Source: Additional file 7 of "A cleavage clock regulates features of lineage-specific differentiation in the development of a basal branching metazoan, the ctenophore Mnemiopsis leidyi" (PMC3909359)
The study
The authors block cytokinesis with cytochalasin B in early embryos of the ctenophore (comb jelly) Mnemiopsis leidyi, while nuclei can still divide, and ask which cell types the arrested cells can form. One cell type studied is the comb cell, which in normal embryos carries large motile compound cilia from about 9 h after fertilization.

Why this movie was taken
It is part of the lineage tracing. The e1 micromeres (small cells born from the E, or end, cells) were injected at the 16-cell stage with DiI, a lipophilic membrane dye (red), and the embryo was then arrested with cytochalasin B. The movie caption says arrest was at the 32-cell stage; the matching figure legend says 16-cell. Single panel, live, transmitted light (DIC, grey) combined with red fluorescence. Comb cells were generally filmed at 5 to 10 images per second; the exact rate and the embryo's age here are not stated. No clock or scale bar.

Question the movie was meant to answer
Are there motile cilia on cells of the arrested embryo, and if so, how does their position relate to the DiI label?

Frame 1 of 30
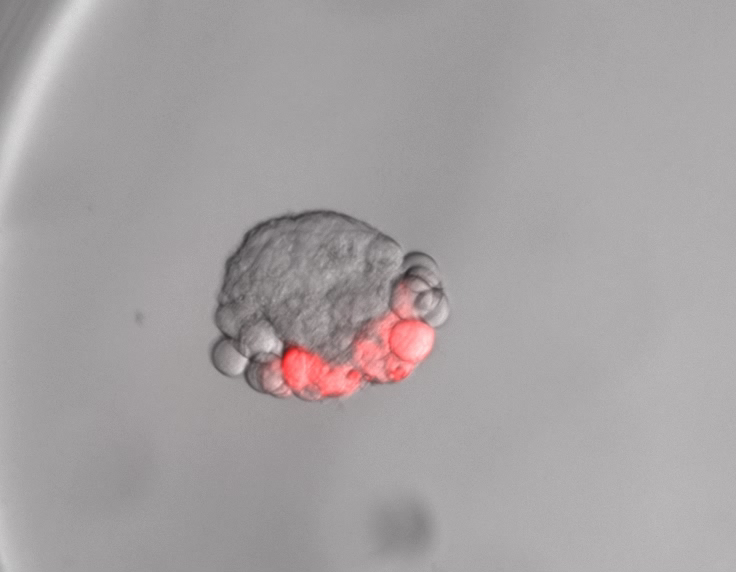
This *Mnemiopsis* embryo is held at an early cleavage stage: cytochalasin B blocks actin assembly, so cells cannot build the contractile ring that divides them, although their nuclei can keep dividing. Large, coarse-textured, yolky macromeres make up most of its bulk, and smaller, smoother, rounded cells, probably micromeres, crowd along one side. Boundaries between the macromeres are hard to see.

In normal ctenophore development, e1 micromeres contribute to the comb rows, where comb cells bundle many long cilia into paddle-like plates that beat as a unit. Lineage tracing is possible because DiI lodges in the membrane and passes to descendants. The experiment asks whether e1-derived cells can still make working cilia without completing the usual divisions, which would suggest that fate depends on inherited determinants and not on the full cell number.

At this moment DiI marks a band of cells on the micromere side, strongest in a few rounded cells, while the clusters at both ends are weak or unlabelled. Unlabelled neighbours offer an internal comparison, though out-of-focus glow blurs exact borders. A faint wisp outside the labelled margin could be cilia or debris; no ciliary tuft is clear, and beating cannot be judged from one frame.

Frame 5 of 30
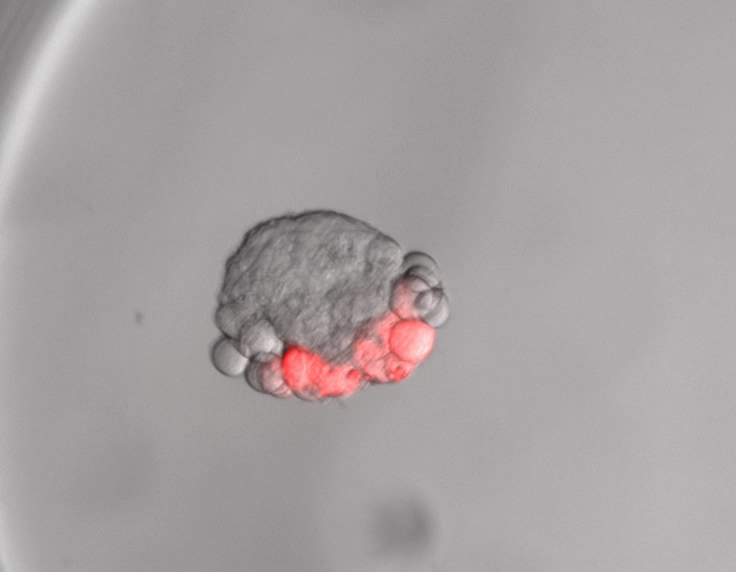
Motile cilia are probably beating on the DiI-labelled side of the arrested embryo. The faint wisp outside the middle of the labelled margin changes from frame to frame: it is a small projecting tip at first, becomes short slanted streaks close to the surface, then projects again. The cells beside it hold their shape and position, so drift of the whole embryo does not explain this. A loose particle would be expected to wander off, so the return to the same spot makes debris less likely than it seemed in the first note.

The wisp is not the only thing that moves. Inside the labelled band, where the large rounded cell meets its labelled neighbours, a dark star-shaped patch appears at frame 3 and is gone one frame later. This could be a second group of cilia in the cleft or on the cell surface, or a twitch of the cells themselves.

Ciliary movement would come from dynein sliding microtubules within axonemes, machinery that does not need the actin assembly blocked by cytochalasin B. The wisp appears to arise from e1-derived cells, but its base is not resolved and a pale cell lies close by. At the usual filming rates these frames span under a second, too sparsely sampled to give beat frequency or stroke direction.

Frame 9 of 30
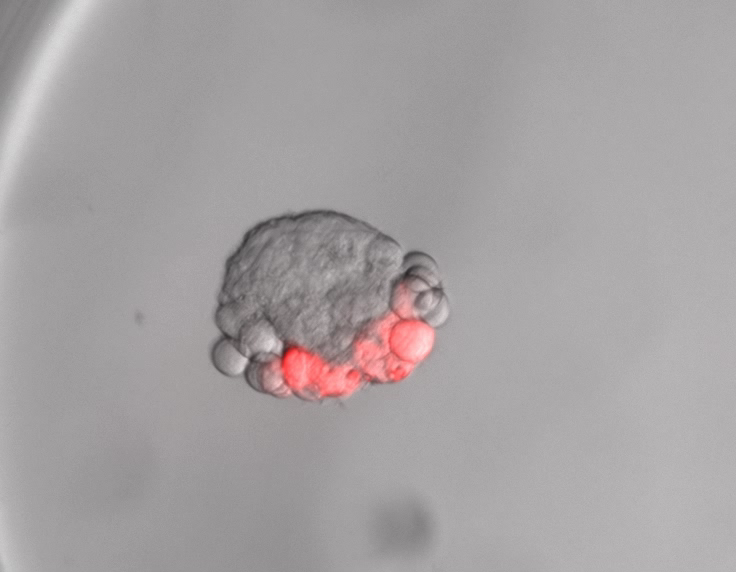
The cilia on the DiI-labelled side very probably keep beating: the fine projection at the middle of the labelled margin goes through a second cycle. It stands out from the surface, shortens to slanted streaks close to the cells at frame 7, then projects again, while the cell bodies stay still. The streaks come four frames after those at frame 3, and this repeated return to one place strengthens the case for an anchored, active structure over loose debris.

A second short dark projection sits a little way along the margin, beside the pale cell, and it changes almost every other frame, out of step with the first. More than one cilium or ciliary bundle therefore probably arises here. They need not be independent: one beat crossing the focal plane twice per stroke could look different at two places when sampled so sparsely. Individual axonemes and a shared base are not resolved, so motility alone does not prove comb-cell identity, and the apparent cycle of about four frames may be an aliased version of a faster beat.

No comparable movement is clear on the unlabelled clusters or macromeres, which fits an e1 origin, although cilia outside the focal plane could be missed.

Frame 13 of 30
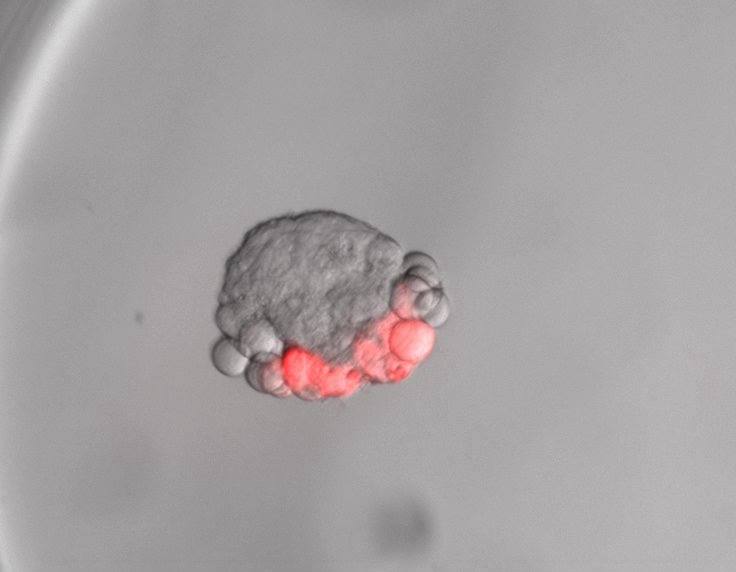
The cilia on the DiI-labelled side go through a third apparent cycle, so the beating is sustained and not a single twitch. The fine projection at the middle of the labelled margin stands out at first, lies as short slanted streaks against the surface for the next two frames, projects again three frames after the start, then fades to a faint tip. The neighbouring cells stay still throughout, so the movement belongs to the projection itself.

Repeated return to nearly the same extended position suggests that basal bodies hold the cilia in the cell cortex while dynein, powered by ATP, bends them. If the usual 5 to 10 images per second applies, three frames would mean roughly 2 to 3 beats per second, but a faster beat sampled this sparsely could look the same. Fading at the end could be bending out of focus. The base remains unresolved, so e1 origin is still inferred from position.

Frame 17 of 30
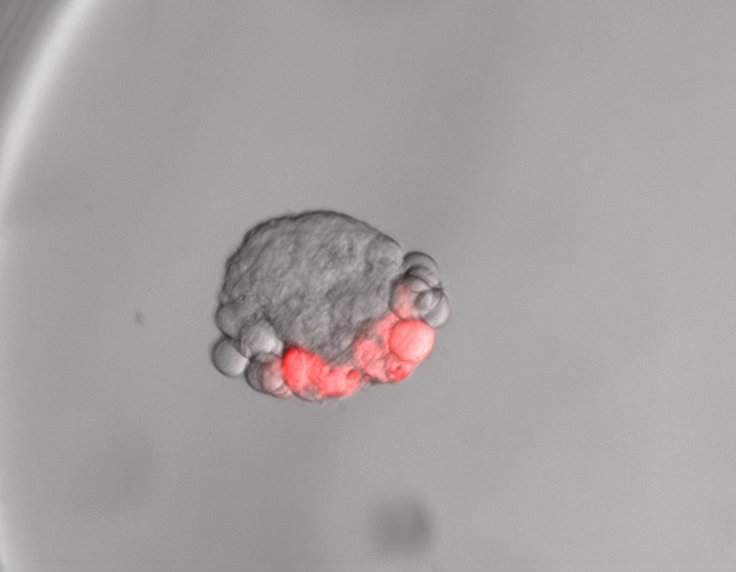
The cilia keep beating on the DiI-labelled side, but the cycle is slightly longer than three frames. The projecting tip at the middle of the labelled margin gives way to vivid slanted streaks in the next frame, the streaks shorten and a faint tip appears beside them, and the tip is distinct again at frame 16. One frame later it has only faded, and the bright streaks have not yet come back. The faint tip, read earlier as a possible fade out of focus, is therefore more likely a repeated phase of the stroke.

Several short streaks slant in parallel along this stretch of margin, so more than one cilium is present, as in a comb cell. They do not all change together: the projection beside the pale cell still switches almost every other frame. A single coupled unit is therefore not established.

In intact ctenophores, balancer cells of the aboral organ act as pacemakers for the comb rows (PMC12912722); here the cilia may be beating autonomously, since axonemes can oscillate by themselves. With only three to four samples per apparent cycle, a faster beat could be aliased, so stroke direction stays undetermined.

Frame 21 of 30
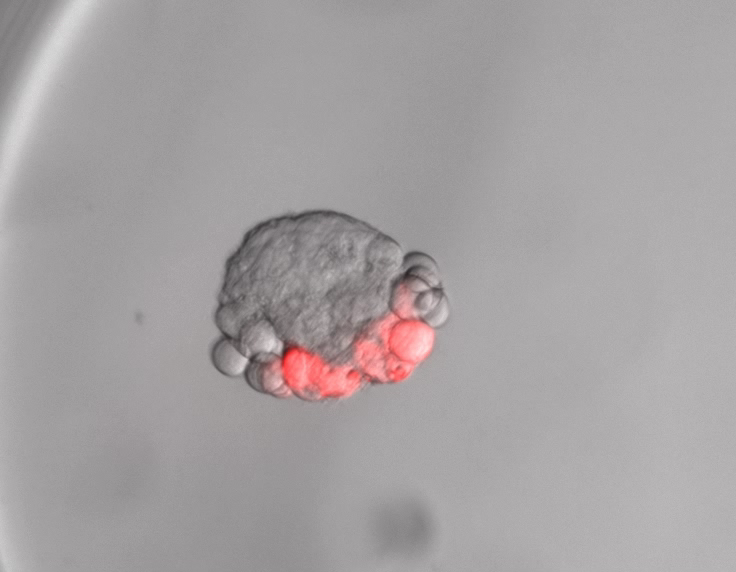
The cilia keep beating with a cycle of three to four frames: the tip at the middle of the DiI-labelled margin is faint, bright slanted streaks replace it at frame 18, the tip returns and fades over the next two frames, and weaker short streaks follow at frame 21. Streaks have now appeared at frames 3, 7, 11, 14, 18 and 21, so the oscillation is sustained but its period is not a whole number of frames. At 5 to 10 images per second its apparent rate would be about 1.3 to 3 beats per second. Comb plates of another ctenophore, *Bolinopsis*, can reach about 20 beats per second in bursts (PMC10272528), so the true rate could be much higher and aliased.

Movement is not limited to this patch. The dark star-shaped patch where the large rounded labelled cell meets its labelled neighbours darkens at frame 17 and again, more strongly, at frame 21. The projection beside the pale cell switches on alternate frames, and smaller changes occur within the most strongly labelled cell. These sites probably carry cilia too, although seen face-on against the cells they cannot be told from small cell movements. All lie within or beside the DiI label, which fits an e1 origin. The embryo does not move, so this beating produces no visible propulsion here.

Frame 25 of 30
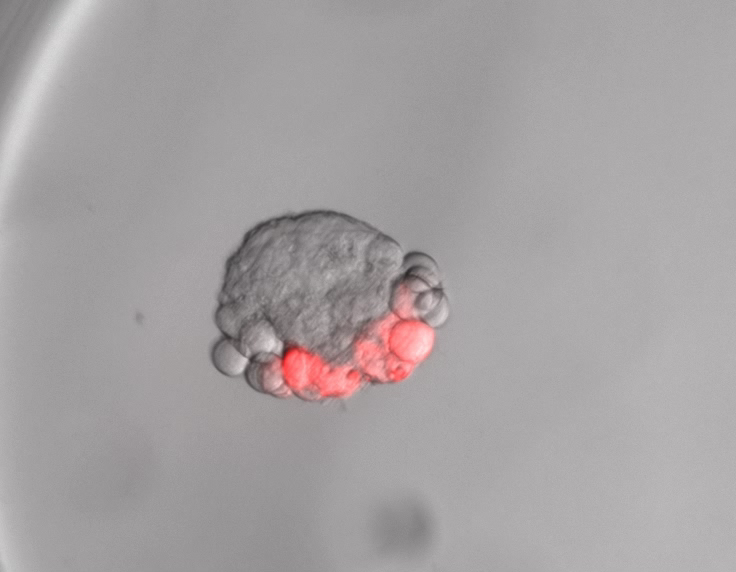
The cilia keep beating, but the cycle becomes irregular. Beyond the middle of the DiI-labelled margin, short weak streaks give way to a tip at frame 22, which fades one frame later without bright streaks replacing it. At frame 24 a distinct dark projection then stands well out from the cells, and it is still extended, though paler, at frame 25.

The beat period may not be a whole number of frames, so sampling drifts to a different phase of the stroke, or one beat may have changed in timing or amplitude; this short sequence cannot separate the two.

The projection is by far the darkest so far but reaches about as far as the one at frame 12, so it may be the same structure brought squarely into focus. Its contrast would suit several cilia moving together, as in a compound cilium, but its true thickness cannot be judged without a scale.

The patch beside the large rounded labelled cell darkens again at frames 24 and 25. The cell bodies nearby stay still, and the ciliary base remains unresolved, so assignment to an e1-derived cell still rests on position.

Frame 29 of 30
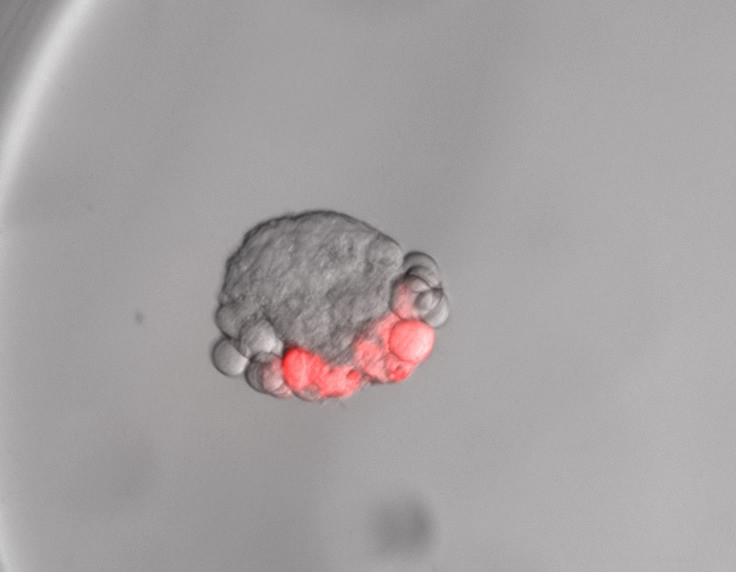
The cilia go on cycling after the strong projection at frame 24, so that irregularity did not signal failing motility, but the rhythm is slower than before. The dark tip beyond the middle of the DiI-labelled margin is still out at frame 26, bright slanted streaks occupy the next two frames, and a faint tip reappears at frame 29. Each posture now lasts two or three frames, and about five frames separate the strong projection from the next tip, against three to four earlier.

Such a change would be expected if sampling drifts against a faster beat whose period is not a whole number of frames. A prolonged beat or repeated sampling of the same phase would look the same. The dynein-driven oscillator therefore need not have changed.

Motile cilia clearly persist beside e1-derived cells, despite the cytokinesis block, and the patch next to the large rounded labelled cell also keeps changing. This supports, but does not prove, comb-cell differentiation: the ciliary base and shared bundle structure remain unresolved, and cilia outside this focal plane may be missed.

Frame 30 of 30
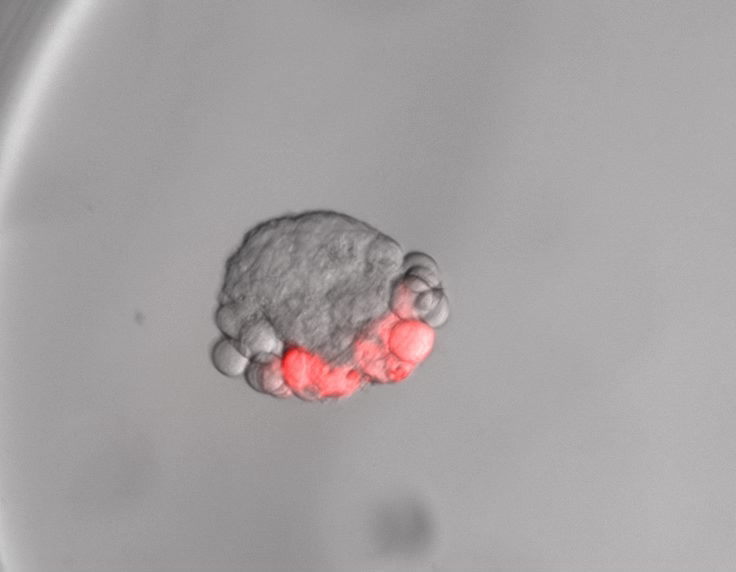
The cilia are still beating as the movie ends. The faint tip beyond the middle of the DiI-labelled margin is gone one frame later, leaving short slanted streaks close to the surface, the posture that followed the tip in earlier cycles. Cell outlines and DiI distribution do not change, so the bending is again confined to the cilia.

The embryo has kept few, large cells yet carries working axonemes, which in normal embryos appear on comb cells hours after cleavage. Ciliary differentiation has therefore probably run on without the usual cell divisions, as expected if e1 cells inherit comb-cell determinants, though this movie cannot show whether nuclear division continued or was needed.

The cilia lie next to DiI-labelled cells and none are evident on unlabelled ones, which supports an e1 origin. Resolving the ciliary base, or staining the compound cilia, would be needed to confirm both the cell of origin and comb-cell identity.

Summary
Cytochalasin B blocks the actin-based contractile ring, so this embryo keeps a yolky macromere mass with smaller rounded cells along one side. DiI, inherited through membrane from injected e1 micromeres, marks a band of these cells. Axonemes bend by dynein sliding microtubules, so ciliary beating does not require the blocked step.

Beside the middle of the labelled band, fine projections extend and shorten repeatedly in frames 1–30, about 3–6 s if the usual 5–10 images per second applies. Slanted streaks at the surface recur at frames 3, 7, 11, 14, 18 and 21, a cycle of three to four frames. The order then becomes irregular: a strong dark projection stands out at frame 24, the tip stays out to frame 26, streaks fill frames 27 and 28, and a tip and short streaks end the movie.

Other sites change too: a projection beside the pale cell, on almost alternate frames, and a dark patch where the large rounded labelled cell meets its neighbours. Cell bodies and DiI distribution stay essentially fixed. The apparent rate at the margin, roughly 1.3–3 beats per second, is probably not the true one: *Bolinopsis* comb cilia can reach about 20 per second (PMC10272528), so aliasing is likely.

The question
The movie answers partly. Motile cilia are present: a projection anchored at one site changes posture cyclically while the neighbouring cells stay still, best seen across frames 3–18 and again in 24–29. Frames 12 and 24 show it extended; frames 14 and 27 show the slanted streaks.

The cilia lie directly next to strongly DiI-labelled cells. Almost all fast movement in the embryo falls within or just beside the labelled band, and none is evident on the unlabelled clusters or macromeres. This supports an e1 origin. However, the ciliary base is unresolved, a pale cell lies nearby, and cilia outside the focal plane could be missed. Comb-cell identity is likewise supported but not proven, because compound structure is not resolved.

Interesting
1. Movement occurs at several places in the labelled territory, not only at the visible projections, including the junction beside the large rounded cell. Several e1-derived cells may be ciliated, or small cell twitches may add to the motion. Confidence is high that these sites move and moderate to low that all are ciliary. Z-stacks with tubulin staining and single-cell e1 labelling would test this.

2. The projection at the margin and the one beside the pale cell show different rhythms, about four and two frames. They could be separate oscillators, or one beat seen once per stroke at one place and twice at the other, with aliasing hiding the link. Together with the irregular beats after about frame 21, this leaves coordination open. I am fairly sure of the difference but not its cause. Filming above 100 images per second would settle it, and isolating the ciliated cells would test autonomy.

3. DiI-labelled territory contains several unequal, rounded bodies with uneven label. These could be separate cells made before arrest, products of incomplete arrest, or blebs from a weakened actin cortex. Confidence is low. Nuclear and membrane staining, with time-lapse from drug addition, would distinguish them.

